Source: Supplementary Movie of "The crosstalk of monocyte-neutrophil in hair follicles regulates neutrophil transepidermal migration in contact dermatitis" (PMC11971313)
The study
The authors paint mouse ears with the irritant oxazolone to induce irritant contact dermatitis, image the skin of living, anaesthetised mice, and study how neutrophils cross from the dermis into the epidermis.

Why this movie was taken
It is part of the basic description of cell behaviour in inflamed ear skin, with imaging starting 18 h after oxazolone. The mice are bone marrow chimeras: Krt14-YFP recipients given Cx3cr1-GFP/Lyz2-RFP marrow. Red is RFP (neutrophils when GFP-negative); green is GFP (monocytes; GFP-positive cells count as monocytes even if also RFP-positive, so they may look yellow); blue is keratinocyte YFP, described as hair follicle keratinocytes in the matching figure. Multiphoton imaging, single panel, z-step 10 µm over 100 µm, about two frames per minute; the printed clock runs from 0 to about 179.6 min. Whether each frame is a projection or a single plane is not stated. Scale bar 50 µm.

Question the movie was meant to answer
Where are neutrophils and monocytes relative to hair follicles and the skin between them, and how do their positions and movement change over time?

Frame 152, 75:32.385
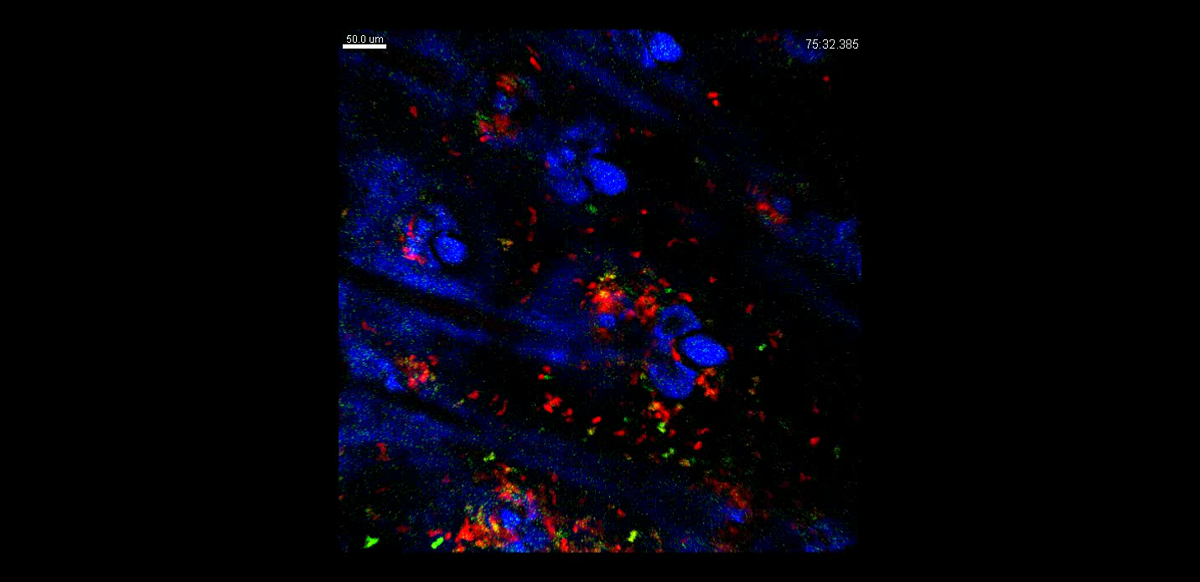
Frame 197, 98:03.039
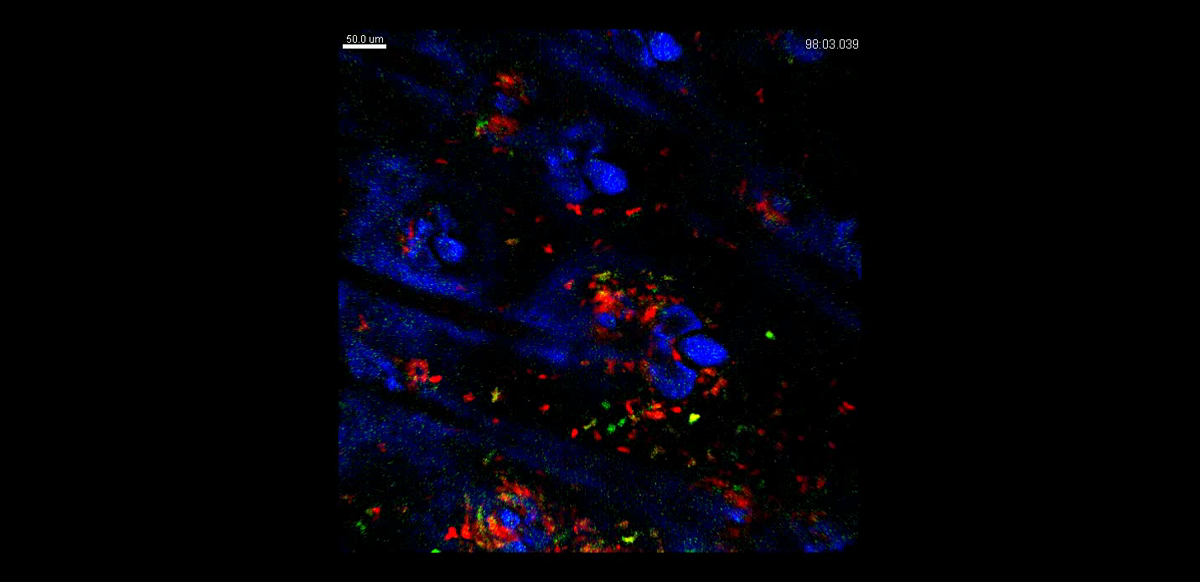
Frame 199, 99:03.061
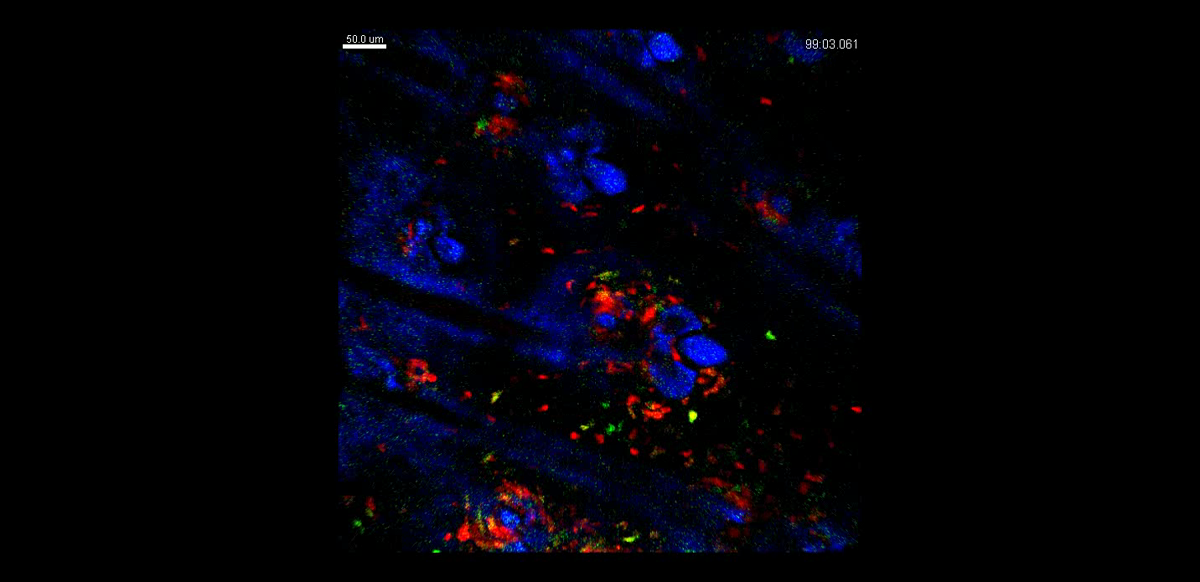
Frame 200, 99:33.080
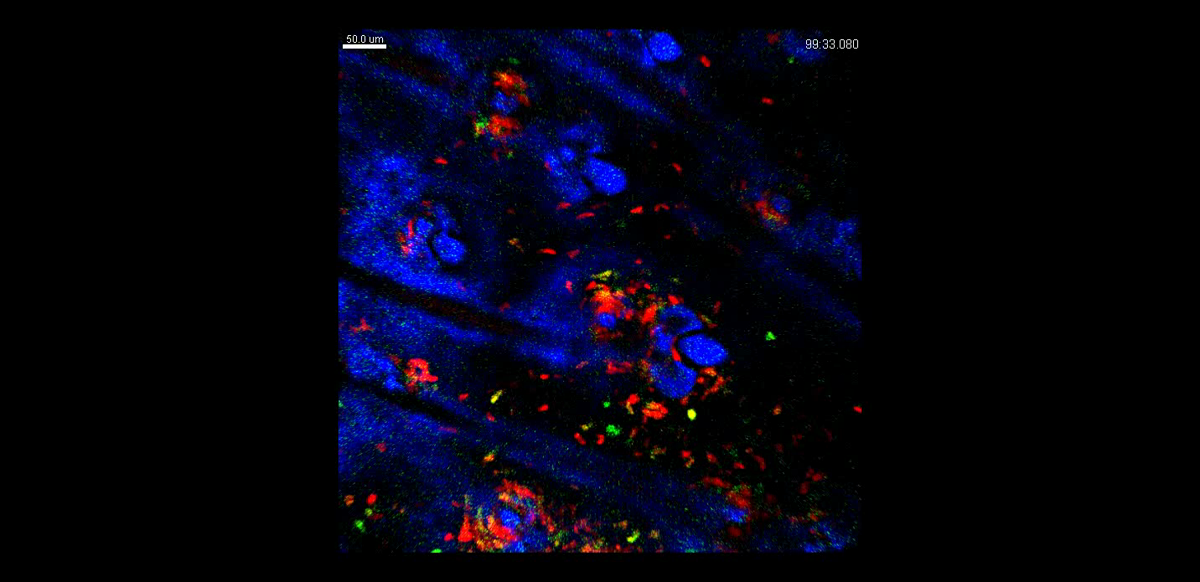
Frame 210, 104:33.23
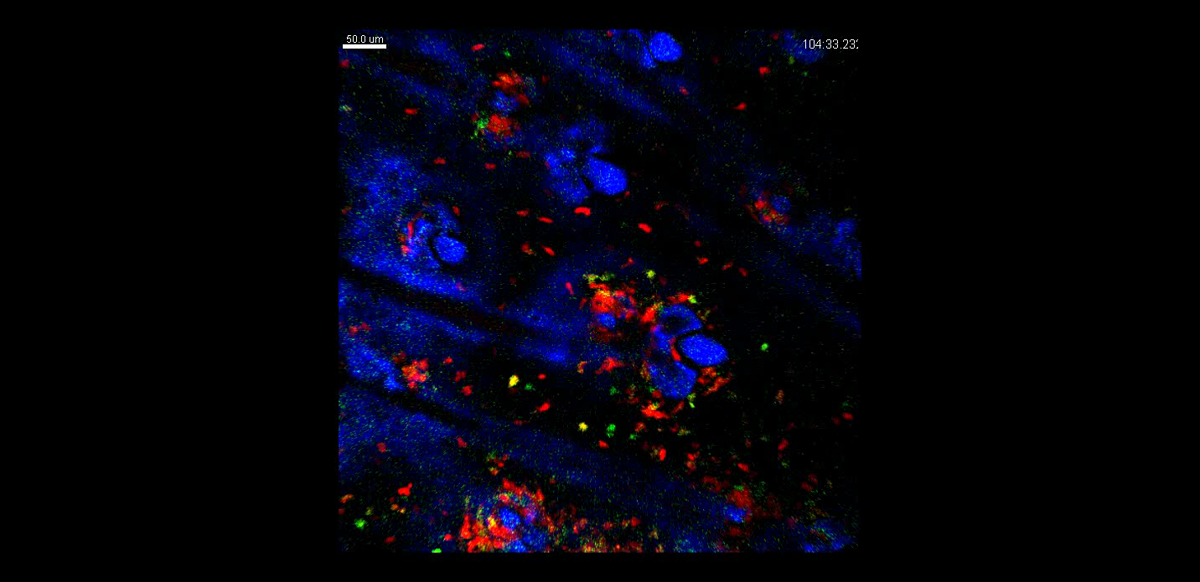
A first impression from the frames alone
RFP-positive cells form paired patches on opposite sides of a round keratinocyte core, with the second central patch filling late. Seen: in the upper-left unit, RFP patches lie above and below a round YFP-positive core. In the central hub the upper patch is present from the start, and a second patch below the core becomes distinct only from about 70-85 min. The cores themselves stay comparatively bare. Knowledge: sebaceous lobules can flank the upper follicle. Inference: cells may be filling paired compartments such as sebaceous lobules one after the other, rather than collecting randomly around a follicle. Paired perifollicular dermal pockets, or a slow change of depth, could give the same geometry. The notes describe the hubs and cores but not this repeated two-sided pattern or its order.

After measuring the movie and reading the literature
Neutrophils pile up on two follicle sides
In one movie of irritated mouse ear skin, neutrophil-type cells gathered on opposite sides of a few hair-follicle cores, and at one follicle the second patch built up about an hour after the first.

What cannot be tested comes first. Nothing in this movie labels sebaceous glands, lipid or basement membrane, and no z-planes come with it. The idea that the red cells fill sebaceous lobules is therefore inference.

The observation itself holds for both follicles the reader named. In the upper-left unit, red cells sit above and below a nearly bare keratinocyte core for all three hours. In the central unit the upper patch is there from the first frame and the lower builds later, from about 60-66 min; a small spot was already present. Depth creep is real, since epidermal blue rises more than tenfold, but the 60-75 min onset happens with flat controls. The later step at 130-145 min coincides with jumps in every control and should be ignored. Even the brightness-matched frames were not matched for epidermal blue.

How general is it? With one rule for all seven cores and no hand-placed patches, opposed filling is strong in 1 of 7 (upper-left), moderate in 2 (central, and bottom, which is a broken ring), and otherwise mainly one-sided or not secure. My first measurement suggested that the pairs share one direction across the hairs. The common rule did not keep that agreement, and I withdraw it.

Are the cells inside a keratinocyte wall? In the upper-left unit yes, in the 3 of 12 sectors where wall and red cells can both be measured; 75% of red signal there is inside late on. In the central unit only 35% is inside early. In the bottom-right unit the early test is impossible. That mixture fits a cuff around the follicle, broken by the hair, nearly as well as paired lobes. 'One after the other' is not a rule: the two upper-left patches reach half-height within about 2 min of each other.

The paper reports and plots neutrophil build-up in follicle regions, drawing these units as dumbbells with their neighbours. Its Supplementary Figure 2 shows, without comment, red cells on both sides of one core from the side and a crescent en face. The nearest other paper I opened, on T-cell clusters around follicles, has no such layout in the passages read. What is left as new is small: a two-sided layout, with uneven timing in one unit of one movie. Z-stacks with a lipid dye and a basement-membrane label would settle the compartment.

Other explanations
1) Perifollicular cuff, dermal or infundibular, broken where the hair leaves (about 30%). For: central unit becomes a C, bottom is a broken ring; Supplementary Fig. 2E shows an en-face crescent away from the exiting hair; only 35% of central RFP is inside the wall early. Against: RFP inside the wall in the testable upper-left sectors.

2) Depth or brightness creep as the whole cause of the late central patch (about 10%; certainly contributes). For: epidermal blue 8 to 106, deeper central arc 98 to 61; fast red changes in both central and both upper-left patches correlate with epidermal blue, r 0.67-0.76. Against: onset at 60-75 min with flat controls.

3) Hair or shadow masking a continuous ring: low, not separately tested; the core stays bright.

4) Chance clumping: unlikely for the upper-left unit, where two-sidedness lasts 3 h; not excluded for weaker units.

5) RFP+ macrophages rather than neutrophils: not excluded cell by cell; the paper warns of this.

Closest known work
PMC11971313 (source, opened): same cells, same field, follicle accumulation and its growth. Left as new: two-sided layout around a core and the unequal timing of two patches in one unit.

PMC4866325 (passages opened): CD4 T-cell/APC clusters around follicles, biased to the isthmus. Same: preferred follicle level. Differs: cell type; no sides or order in passages read.

PMC13153023 (passages opened): topical S. aureus; dermal neutrophils at 24 h, microabscess-type structures later, gland-associated epithelial reporter. Differs: the gland signal is epithelial, fixed tissue.

PMC9686445 (review, neutrophil passages opened): sebocytes attract neutrophils via IL-8 in vitro; a possible mechanism, no geometry.

PMC7356900 (not opened; abstract): neutrophilic inflammation of sebaceous glands in a dog.

Ten searches, open-access titles and abstracts only, found no paired or sequential filling.

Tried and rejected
Shared patch axis across the hair direction: my first measurement (79, 82, 80 deg) used hand-placed patches; a common rule on all 7 cores does not reproduce the agreement, so it is withdrawn. Bottom-right as a third clear pair: withdrawn, ratio 1.4 with jitter down to 1.0. Two-sidedness as general: rejected. Sequential filling as a rule: rejected, upper-left sides rise together. Second patch absent at start: rejected. Depth creep as sole cause of the 60-75 min onset: rejected; size of the 130-145 min step: not usable. Cells passing from upper to lower patch: no track seen, but bodies are unresolved there. First stack load failed for memory, redone.

